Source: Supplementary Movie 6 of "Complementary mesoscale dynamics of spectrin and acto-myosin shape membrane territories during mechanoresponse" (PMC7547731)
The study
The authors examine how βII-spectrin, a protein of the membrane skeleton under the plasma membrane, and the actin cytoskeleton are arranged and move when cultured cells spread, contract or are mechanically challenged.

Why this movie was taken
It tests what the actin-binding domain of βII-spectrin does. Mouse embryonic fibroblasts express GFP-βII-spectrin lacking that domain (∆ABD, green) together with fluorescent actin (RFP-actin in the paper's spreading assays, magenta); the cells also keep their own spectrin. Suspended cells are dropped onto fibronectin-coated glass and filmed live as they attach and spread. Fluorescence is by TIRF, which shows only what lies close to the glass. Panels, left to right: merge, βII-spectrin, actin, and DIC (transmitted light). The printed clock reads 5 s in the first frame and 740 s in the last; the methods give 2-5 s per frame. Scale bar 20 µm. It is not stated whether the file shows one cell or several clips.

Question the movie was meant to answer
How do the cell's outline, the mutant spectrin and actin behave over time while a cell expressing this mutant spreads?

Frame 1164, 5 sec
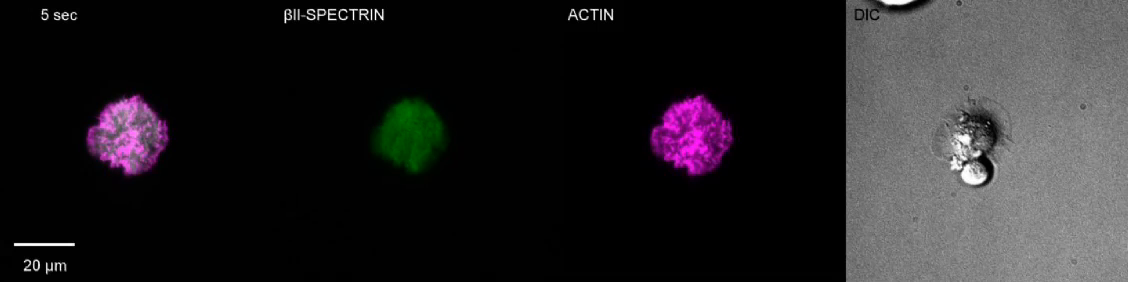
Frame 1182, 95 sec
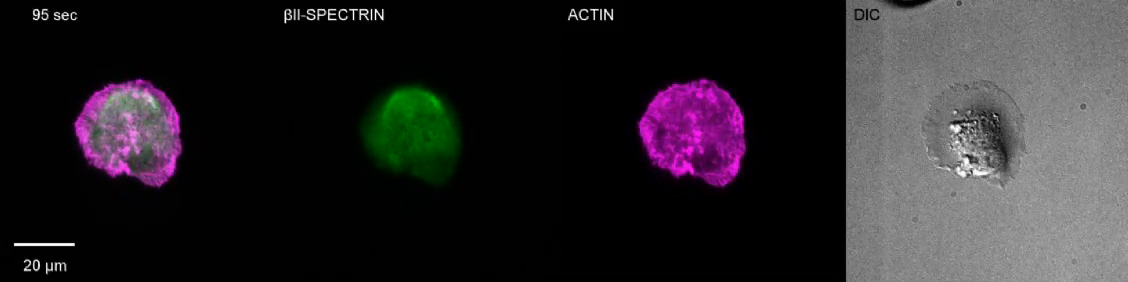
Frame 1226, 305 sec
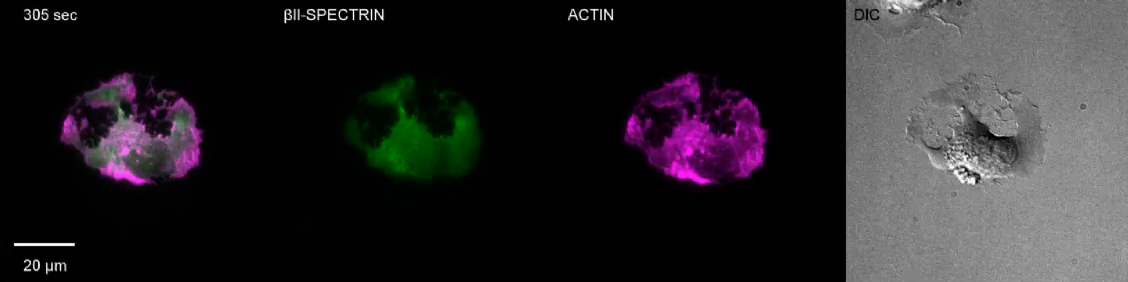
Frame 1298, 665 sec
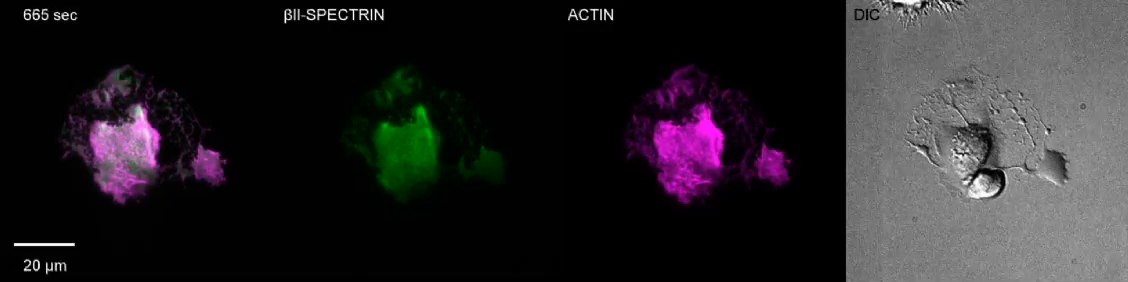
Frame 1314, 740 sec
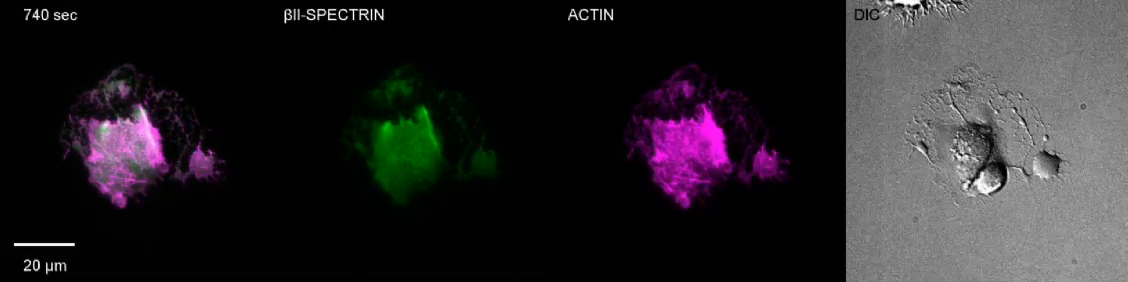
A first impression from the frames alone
A bystander cell without visible TIRF signal also appears to spread and then retract. Seen: in DIC the partly visible neighbour looks flat and granular with a thin skirt at about 170-425 s. By 500 s it is high-contrast and rounded, and by 590-740 s it has a spiky edge like retraction fibres. No GFP or RFP signal is visible at the matching TIRF position. Inference: if this cell does not express ∆ABD, it is an accidental internal control, and its retraction in the same minutes as the filmed cell's failure would point to a shared cause such as light, temperature, medium or fibronectin quality. The notes do not mention it. Caveats: only a sliver is in view, and TIRF may miss a dim or poorly attached expresser.

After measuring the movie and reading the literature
A neighbouring cell with no signal also retracts
In one of six clips meant to show mutant-spectrin cells collapsing, a neighbour at the picture edge with no displayed mutant spectrin or labelled actin also spreads for about five minutes and then pulls back, but of the three neighbours that spread in the movie it is the only one to do so, and whether it truly lacks the mutant cannot be tested here.

What cannot be tested comes first: whether this neighbour expresses ∆ABD, what its whole outline does, and why it retracts. The raw fluorescence and uncropped DIC needed are not available here. The count is also small: of three neighbours that spread in Movie 6, one retracts and two do not, and a fourth never spreads.

What is seen is solid. In the sixth clip a second fibroblast lies across the top edge of the DIC field. It starts round, puts out a thin ruffling skirt from about two minutes, then rounds at about 440-485 s, leaving straight retraction fibres, and later grows short spikes. Its visible edge reaches 41 pixels from the border at 395 s and falls to 18 by 485 s, about 7.7 µm in 90 s; an empty strip gives nothing. Fixed spots and focus are steady.

No green or magenta signal appears beneath the skirt, but the clip's display floor is clipped. Methods make a non-expresser plausible, since plasmids were electroporated transiently and only the filmed cell was chosen for double expression. Plausible is not shown.

The idea of a shared cause is weakened by two measurements. The filmed cell's hole is open about 200 s before the neighbour rounds. In clip 2, with the same detector, a neighbour with negligible green advances about 12 µm up to 775 s without retreat while the filmed expresser breaks into fragments. That neighbour carries faint red and, late, under one grey level of extra green, so it is not a perfect control, and the two clips may come from different dishes.

Retraction in late spreading is known for ordinary fibroblasts (PMC2581916), although another paper would expect myosin-driven retraction later (PMC6310885). The source paper compares ∆ABD with full-length and ∆PE/ANKbs expressers (Fig. 6f-g) and excluded live experiments hampered by toxicity. I found no score of untransfected neighbours in the passages, figures and supplements opened. One neighbour does not overturn its comparison.

I judge this most likely an unlabelled fibroblast retracting at a baseline rate, about even odds, with a dim expresser as main rival. The test is simple: score retraction in non-expressing and expressing cells of the same uncropped fields, blind to expression.

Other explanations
1. Dim ∆ABD expresser below the clipped floor (about 0.28). For: clip 6 floor is 0-1; in clip 2, where red is less clipped, neighbours show faint red, so dim signal would vanish in clip 6. Against: neither colour shows anything in the thin attached skirt.

2. Shared field-wide cause such as light, temperature, medium or coating (about 0.15). For: both cells fail in one clip, and the reporting summary says experiments hampered by toxicity occurred and were excluded, so toxicity was a known risk. Against: about 200 s between failures. In clip 2 a neighbour gains about 12 µm of edge while the filmed expresser breaks up. A cause that depends on cell age is not excluded. Clips 2 and 6 are not known to come from the same dish.

3. Damaged or dying neighbour (about 0.05). Spikes regrow after retraction, which argues against it.

4. Stage drift, focus change or splice (about 0.02). Fixed spots, steady sharpness and fibres left behind argue against it.

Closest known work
Nearest: PMC2581916 (passages opened): fibroblasts in late spreading show large-scale retractions beside protruding and quiet regions. Same: retraction in late spreading of fibroblasts without a spectrin mutant. Differs: regional and quantified; rounding after retraction not described in the passages read. Left as new: one unlabelled neighbour, 1 of 3, retracting in a ∆ABD movie.
PMC6310885 (passages opened): myosin-dependent retraction said to need about 20 min, against an ordinary early retraction.
PMC4728310 (passages opened): excess contractility impairs spreading in PTP1B-null cells; also compares transfected and non-transfected cells in one field.
PMC8718804 (passages opened): blue light reduces PC3 motility over hours; no unlabelled-cell retraction in the passages read.
PMC6132645 (search opening only): αII- or βII-spectrin knockdown in dermal fibroblasts did not affect adhesion or cell size.
My 7 searches found no paper scoring non-expressing neighbours in ∆ABD spectrin spreading.

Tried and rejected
A fluorescence strip at rows 0-9 caught printed labels; label-free windows replaced it. Convex-hull fill of the filmed cell was contaminated by clock and label and is not used. A raw DIC pixel count was noise-dominated and replaced by a smoothed detector, 0 px in its control. The detector run on clip 2 found steady advance, with 0-33 noise pixels in its control area; this went against a cause common to all cells. Earlier wording that clip 2's neighbour has no clear green is narrowed: green is within 0.1 of background until about 415 s, then rises at most about 0.9 grey levels, with the filmed expresser's green median at 90; spill, scatter or very weak expression cannot be separated. Red there is about 4-7 levels above background, so it may carry weak RFP-actin or autofluorescence and is not a clean untransfected control. Drift, focus and splice rejected.

